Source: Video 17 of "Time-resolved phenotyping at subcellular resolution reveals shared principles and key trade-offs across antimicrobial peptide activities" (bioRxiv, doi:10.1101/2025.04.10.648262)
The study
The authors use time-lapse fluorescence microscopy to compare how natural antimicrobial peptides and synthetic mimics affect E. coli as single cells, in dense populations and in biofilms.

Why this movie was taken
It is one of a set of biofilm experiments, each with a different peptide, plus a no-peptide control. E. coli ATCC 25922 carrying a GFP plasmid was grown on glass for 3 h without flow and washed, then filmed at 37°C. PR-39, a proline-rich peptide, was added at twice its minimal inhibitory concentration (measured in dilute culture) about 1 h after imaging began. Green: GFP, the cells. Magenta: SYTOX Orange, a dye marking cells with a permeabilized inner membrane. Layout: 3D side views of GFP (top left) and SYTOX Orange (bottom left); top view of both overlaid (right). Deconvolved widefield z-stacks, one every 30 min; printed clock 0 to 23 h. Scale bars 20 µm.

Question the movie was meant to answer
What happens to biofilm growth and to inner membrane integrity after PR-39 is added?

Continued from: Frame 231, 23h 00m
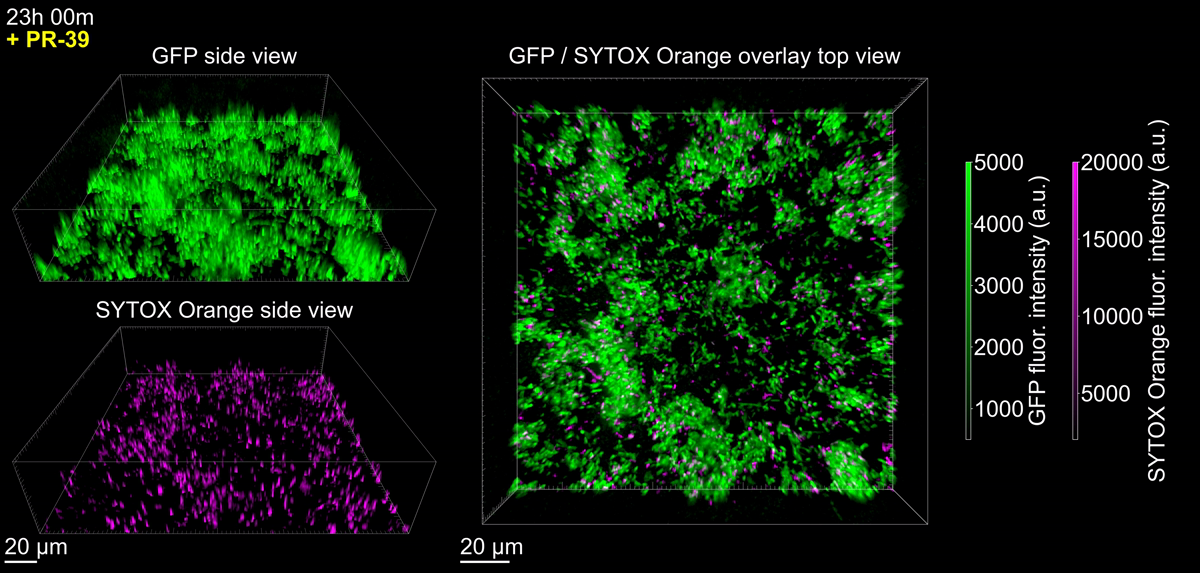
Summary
E. coli stuck to glass grow into clusters by dividing in place, and this depends on ribosomes and intact inner membranes. GFP marks the cells, and SYTOX Orange marks cells whose inner membrane has failed. From 0 to 1 h, rods became rafts and clusters widened and began to merge, with no dye-positive cells until 1 h. After PR-39 addition at about 1 h, cluster outlines changed little and expansion nearly stopped. Inner-membrane failure appeared in a few dozen cells at 1 h, rose from about 2 h and fastest from 6 to 9 h, levelled off at about 10 h, fell by about a quarter from 11h 30m to 17h 30m, then recovered about half of that loss or more by 23 h, always in a scattered minority. Cell exchange continued: loose GFP-rich masses passed at 6h 30m and later, and aggregates settled at 7 h, 10h 30m and 11h 30m and stayed without expanding. These landings account for most of the gain in GFP cover. Outside them, open glass gained about a fifth more rods between 6 h and 23 h, by settling or slow residual division, while cluster GFP faded by about a quarter from 5 h. In other work, proline-rich peptides enter cells and block protein synthesis (PMC7582929), which fits arrest without widespread lysis.

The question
After PR-39, the biofilm grew little but was neither cleared nor dispersed, and inner membranes failed slowly in a minority of cells. The movie answers the membrane part fairly clearly: there is no dye signal at 0 h, scattered stained cells at 6h 30m, clearly more at 10 h, and still a minority at 23 h. The untreated control shows almost no dye, so the failures follow treatment. Stained cells can be lost or fade, however, so the count at any time underestimates total permeabilization. It also answers the growth part when set beside that control, where free cells crowd the imaged volume by 3h 30m to 4 h and GFP saturates the display by about 9h 30m. Nutrient limitation therefore cannot be the main reason for the stall. Arriving cells still confuse any slow gains, and viability is untested.

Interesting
1. Neighbouring cells had different fates: stained and unstained cells lay side by side, without a front moving in from cluster edges. Uptake, growth state or peptide bound by dead cells could differ. The pattern is clear, the cause uncertain. Labelled PR-39, an sbmA mutant and single-cell tracking would test this.

2. Dye-positive cells were lost as well as gained. From 11h 30m to 17h 30m their number fell by about a third on open glass but by only about a sixth in clusters, yet single stained spots rarely stayed recognizable for three hours in either place, so better retention in clusters is not shown. Some stained filaments dimmed without moving, so DNA loss or bleaching adds to detachment. A membrane label, DNase treatment and matrix mutants would separate these.

3. Intact-looking aggregates kept arriving, and at least three stayed, yet none visibly expanded over the following 11 to 16 h. Shed clusters can therefore reattach under treatment, but without growth while PR-39 is present. Settling is fairly certain; survival is unknown. Collecting effluent, washing out the peptide and imaging regrowth would test it.

